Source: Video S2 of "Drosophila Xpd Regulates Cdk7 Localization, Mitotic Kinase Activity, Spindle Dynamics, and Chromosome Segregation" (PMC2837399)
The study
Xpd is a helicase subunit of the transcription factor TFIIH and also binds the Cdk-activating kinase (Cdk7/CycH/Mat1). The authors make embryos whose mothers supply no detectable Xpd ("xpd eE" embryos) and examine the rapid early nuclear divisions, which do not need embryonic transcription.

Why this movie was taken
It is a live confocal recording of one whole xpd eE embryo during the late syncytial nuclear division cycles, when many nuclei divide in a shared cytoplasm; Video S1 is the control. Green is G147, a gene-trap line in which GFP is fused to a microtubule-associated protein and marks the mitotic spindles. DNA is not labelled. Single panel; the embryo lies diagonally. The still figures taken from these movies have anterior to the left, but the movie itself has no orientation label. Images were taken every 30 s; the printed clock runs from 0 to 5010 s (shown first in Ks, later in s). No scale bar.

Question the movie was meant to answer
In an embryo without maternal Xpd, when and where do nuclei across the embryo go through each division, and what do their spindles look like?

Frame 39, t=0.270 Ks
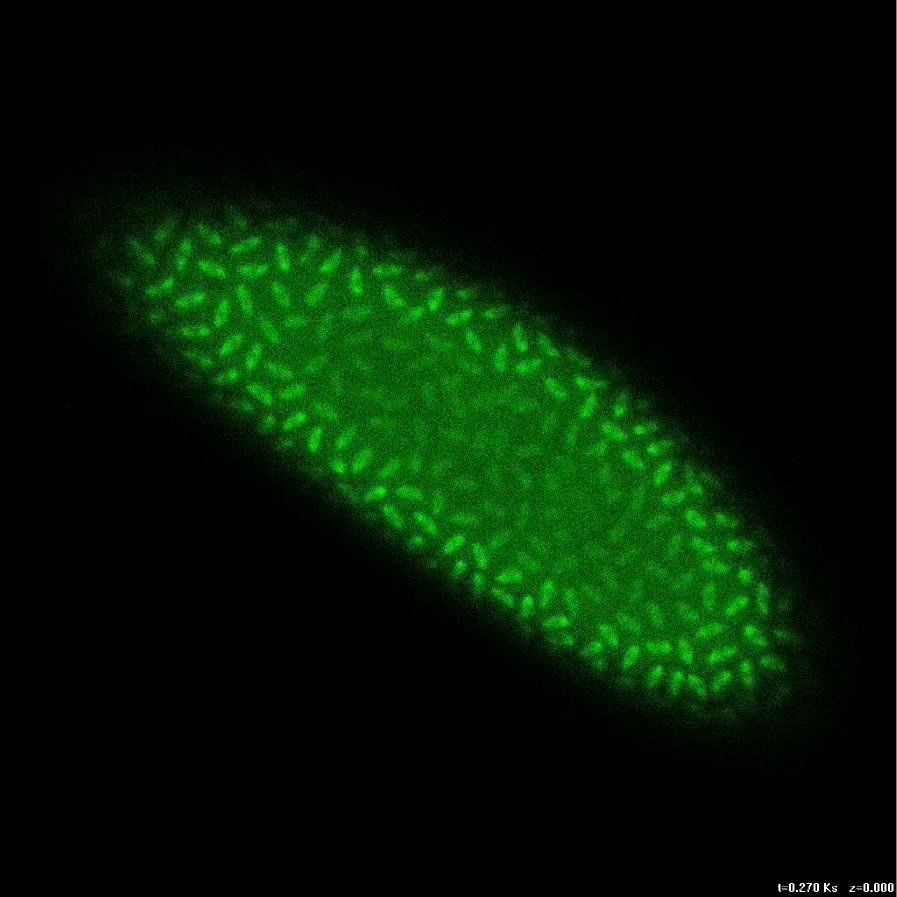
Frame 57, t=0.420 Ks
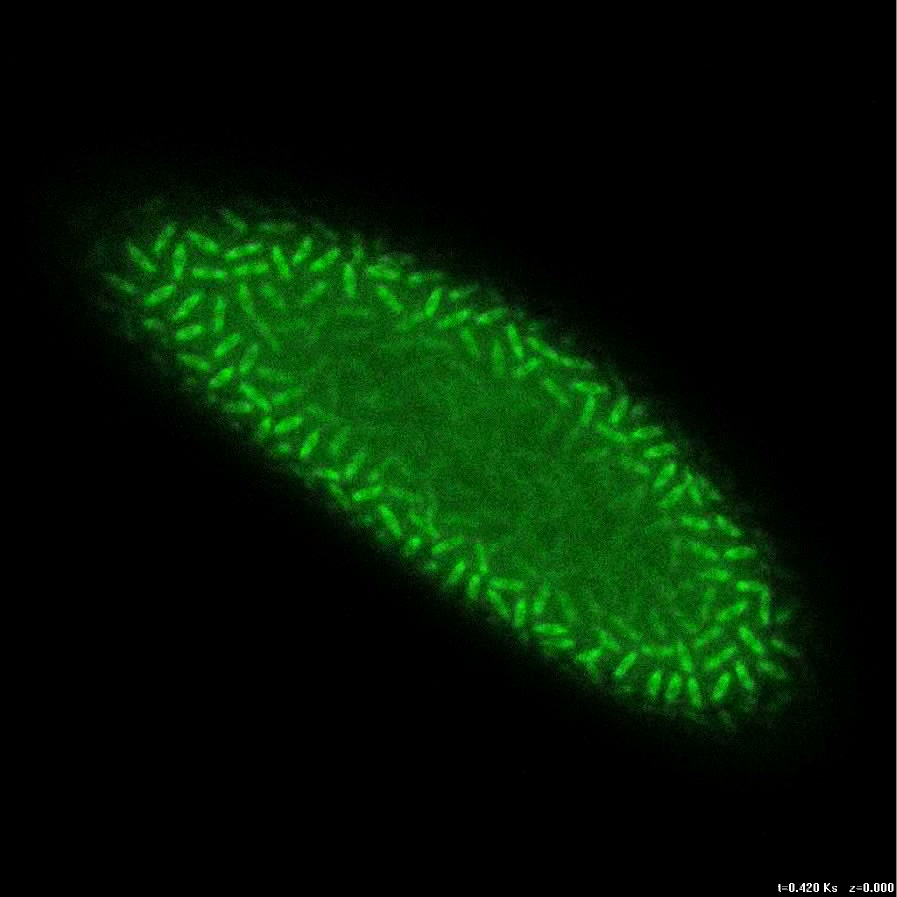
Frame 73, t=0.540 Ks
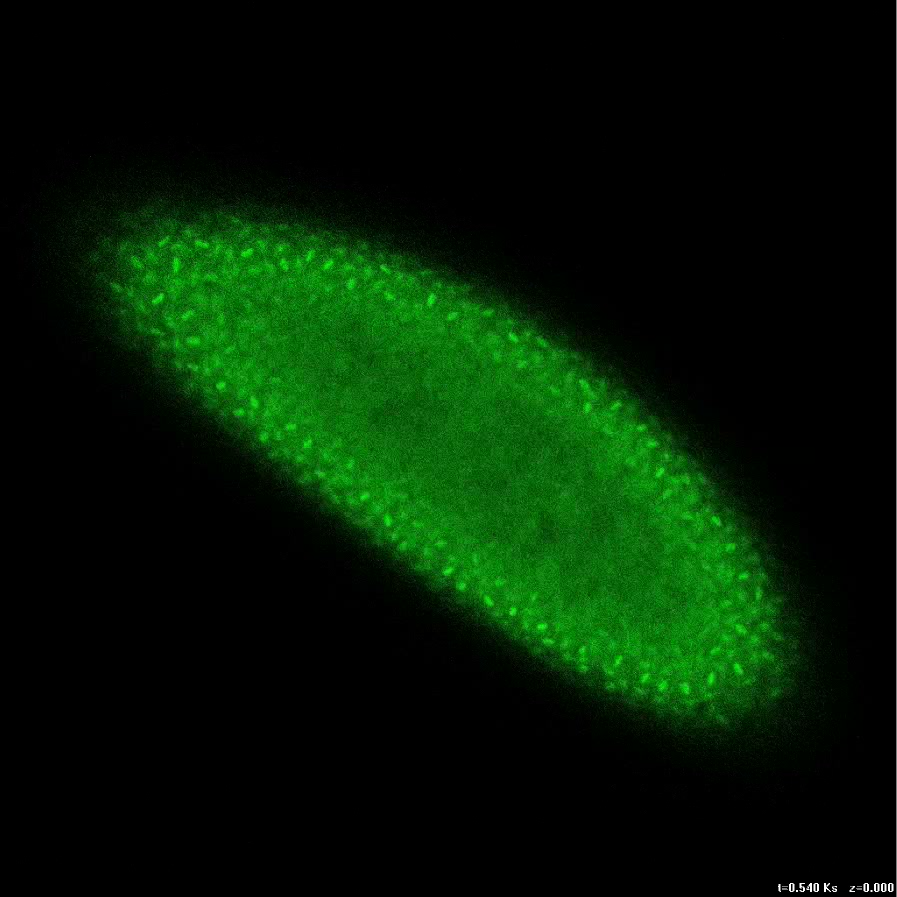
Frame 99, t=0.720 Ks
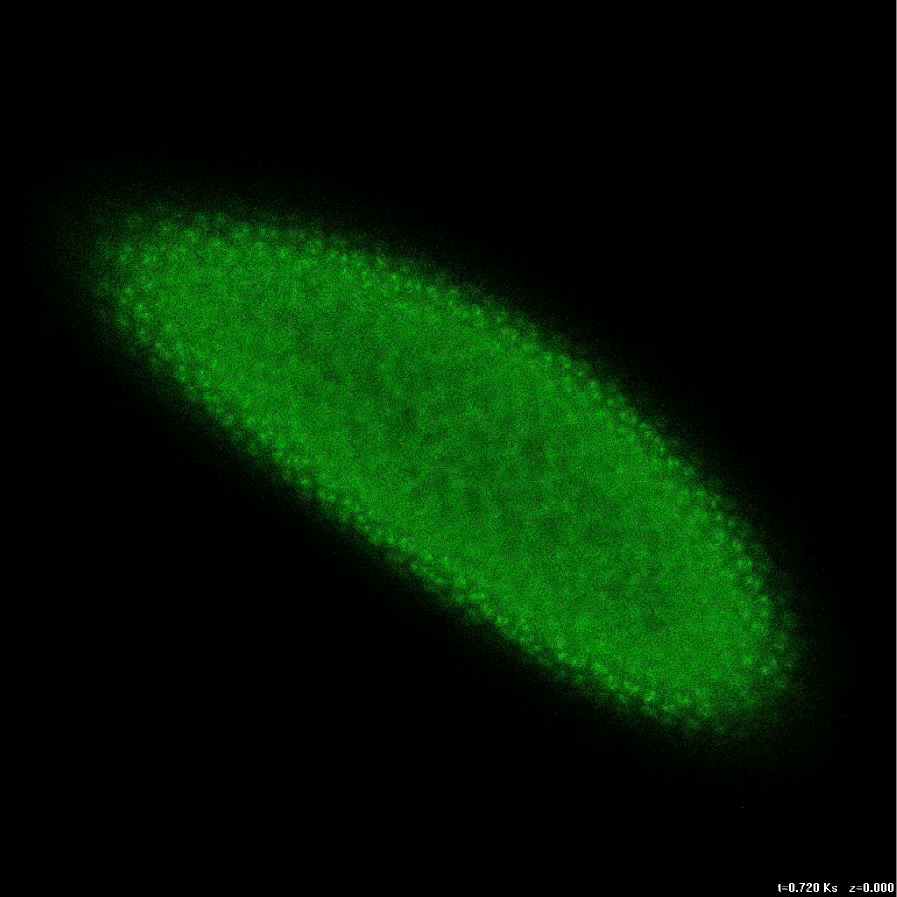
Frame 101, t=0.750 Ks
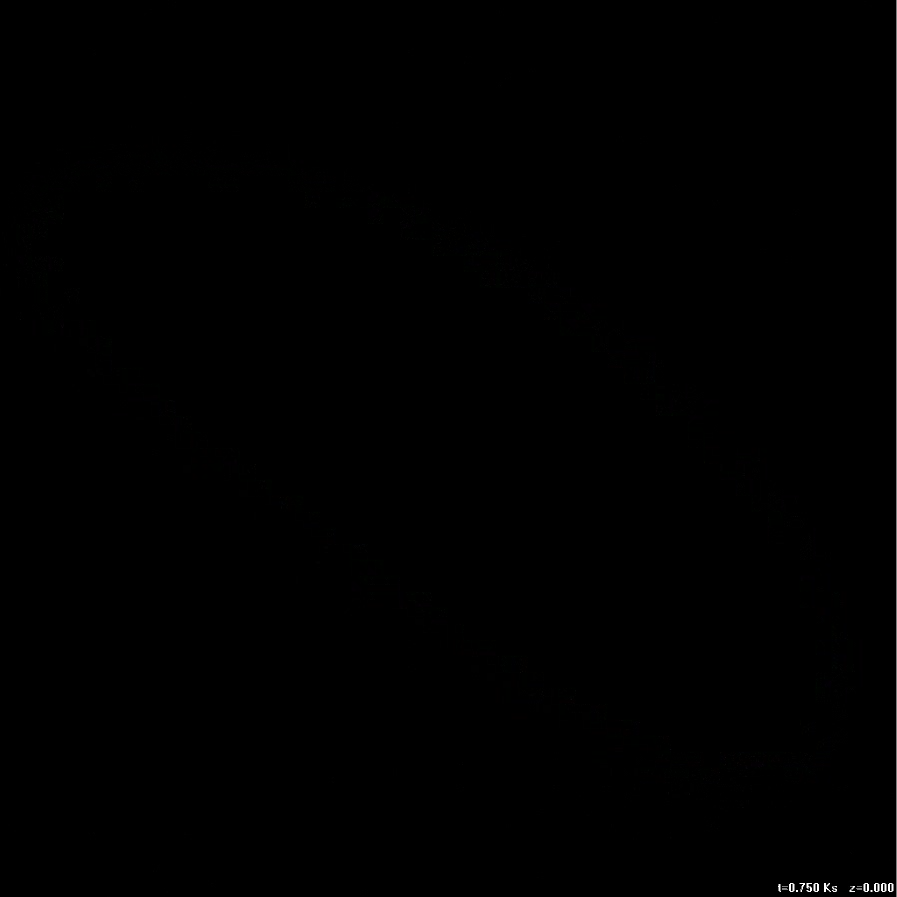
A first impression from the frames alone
The growing lag may come from a fixed proportional difference in local clock period between the two ends. Seen: spindles assemble at about 240, 1320 and 3300 s at the upper-left end, and at about 210, 1440 and 3660 s at the other. The local cycles are therefore roughly 18 and 33 min at one end, against 20.5 and 37 min at the other. The second end runs about 12-14% slower in both cycles, although absolute period nearly doubles; 30 s sampling makes each ratio uncertain by several percent. Inference: a constant fractional gradient in rate, with little resetting between regions, would produce both the order reversal and the increasing lag. The 'wave' could then be mainly a phase wave of weakly coupled local timers, not a propagating Cdk1 trigger wave, and the leader need not be a new pacemaker. Two cycles in one embryo cannot establish this.

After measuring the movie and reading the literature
Posterior lag grows, but not in fixed proportion
In one fly embryo lacking maternal Xpd, the rear end falls further behind the front at each of the last two nuclear divisions, but it runs about 7% slow in the first of these cycles and 12-14% slow in the next, so one constant rate difference does not explain the lag.

Embryos without maternal Xpd lose the near-synchrony of the late syncytial divisions. The first reader proposed that the two ends of this embryo run on clocks differing by a constant 12-14%, so that the lag grows in proportion to cycle length. Barriers, temperature steps, Cdk1 activity and a second mutant embryo could not be tested, so only the timing is judged here, in one embryo, three mitoses and two cycles.

The growing lag is real. The mitoses are cycles 11, 12 and 13, anterior to the upper left. By spindle-texture alignment the posterior (82% of length) lags the anterior (18%) by about 0, 79 and 372 s; straightened strips show it by eye. In the control embryo, measured the same way, lags are 20, 40 and 23 s, with no progressive growth.

The constant ratio is not real. The posterior excess is about 7% in cycle 12 and 12-14.5% in cycle 13. It is unequal in all six checks made on two flanks using whole mitosis, entry or exit. Equality would need nearly twice the cycle-12 lag. The reader placed posterior spindle assembly at 1440 s, though spindles are visible by 1380-1410 s, and built the 'reversal' on one 30 s step at the anterior tip. The weakest point is mitosis 11, seen in a deeper focal plane before a blank frame; lost time there would only lower the cycle-12 fraction.

Part of the idea survives locally. From 20 to 50% of length the added delay is 3.2-3.6% in cycle 12 and 2.2-2.9% in cycle 13, roughly proportional. From 65 to 80% it is 0.1-1.4% and then 7.0-7.4%. The change is thus posterior and specific to cycle 13 in this embryo. Rough nuclear counts show no matching density step.

Whether the last front is a timing-gradient wave or a coupled front stays open. Its pace is uneven, which argues only against a uniform trigger wave. The phase-wave view is already established for Drosophila according to PMC7755385, and PMC3616919 attributes apparent waves to regional cycle length.

The source paper reports the biology: delays of 50-100% anteriorly and longer posteriorly, and a late posterior wave in 10/14 embryos, seen in 1/11 rescued. Figs 3-7 and S1 were examined; Fig 4 shows this embryo, and Fig 7 shows that another mutant embryo can already be asynchronous in cycle 11. What remains new is position-resolved ratios in one embryo, a small refinement, hence the low score.

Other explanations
1) One fixed proportional gradient over the whole embryo, weakly coupled timers (the reader): for, 20-50% of length gives 3.2-3.6% and 2.2-2.9%; against, 65-80% gives 0.1-1.4% and 7.0-7.4% and end-to-end 7 vs 13%. Time lost unseen at 750 s would lengthen cycle 12 at both ends alike and could only lower its fraction. As stated, 0.05.
2) Timing-gradient (phase) wave with a gradient that changes between cycles: for, the cycle-13 front is uneven, with lags of 71-84 s over 20-50% and 261-264 s over 50-80%; against, timing maps cannot exclude coupling in non-uniform cytoplasm. About 0.5, a layer beneath the best explanation.
3) Trigger wave in cycle 13: for, PMC7755385 cites theory predicting takeover as cycles slow; against, non-constant speed excludes only the simple uniform version. About 0.3.
4) Nuclear density: rough counts per strip bin 24-34 in cycle 12 and 43-58 in cycle 13, slightly fewer at the anterior-most bin and no posterior jump. About 0.1; a small contribution is not excluded.
5) Temperature or mounting gradient: no imaging temperature found in the Methods passages read; rescue counts argue against it in general, but not tested in this embryo. About 0.07.
6) Focus change or repeated frames: cannot make the within-frame fronts of mitoses 12 and 13, but mitosis 11 was viewed in another plane, so its zero lag is the weakest point. For equality the posterior would have had to lead by roughly 55-80 s in mitosis 11; it does not. About 0.03.

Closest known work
Nearest: PMC2837399 (opened): this movie, posterior delays longer than anterior; does not give the ratios or that the posterior change is specific to cycle 13. PMC3616919 (opened): in normal cycles 7-13 mid-embryo nuclei have slightly longer cycles, giving 'apparent' waves; same timer idea, wild type. PMC7755385 (opened): Xopus (frog) egg extract with about 20% local period differences; states that Drosophila mitotic waves have been attributed to phase waves and that theory predicts trigger waves when cycles slow; so the phase-wave reading is established, not new. PMC3813724 (opened): wave speed falls with cycle and is constant across an embryo; here it is uneven. PMC7314552: abstract only. Deneke 2016 and Vergassola 2018: seen only as citations. Left as new: only the two-cycle, position-resolved ratios in 1 embryo.

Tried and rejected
Single-metric correlation for mitosis 13 jumped anteriorly (-114 to -307 s) because metaphase spindles and telophase midbodies give two contrast peaks; half-fall was unreliable there for the same reason. Replaced by nine features with resampling, then split by flank and by entry/exit and by axial segment. My first control measurement used the single metric; it was repeated with the main method. A check returned nothing. Bins below 15% are dim and poorly correlated and were not used for ratios. The uneven-front and duration comparisons are from one embryo. Results against my reading: the anterior half is roughly proportional; upper-flank exit gives a mitosis-11 lag of -16 s and the highest cycle-12 fraction, 8.7%; the 35-50% segment of the lower flank shows almost no gradient in either cycle. My earlier remark that mitosis duration varies less than interphase was by eye; entry and exit lags in cycle 13 are 323-330 and 340-359 s, which fits it.

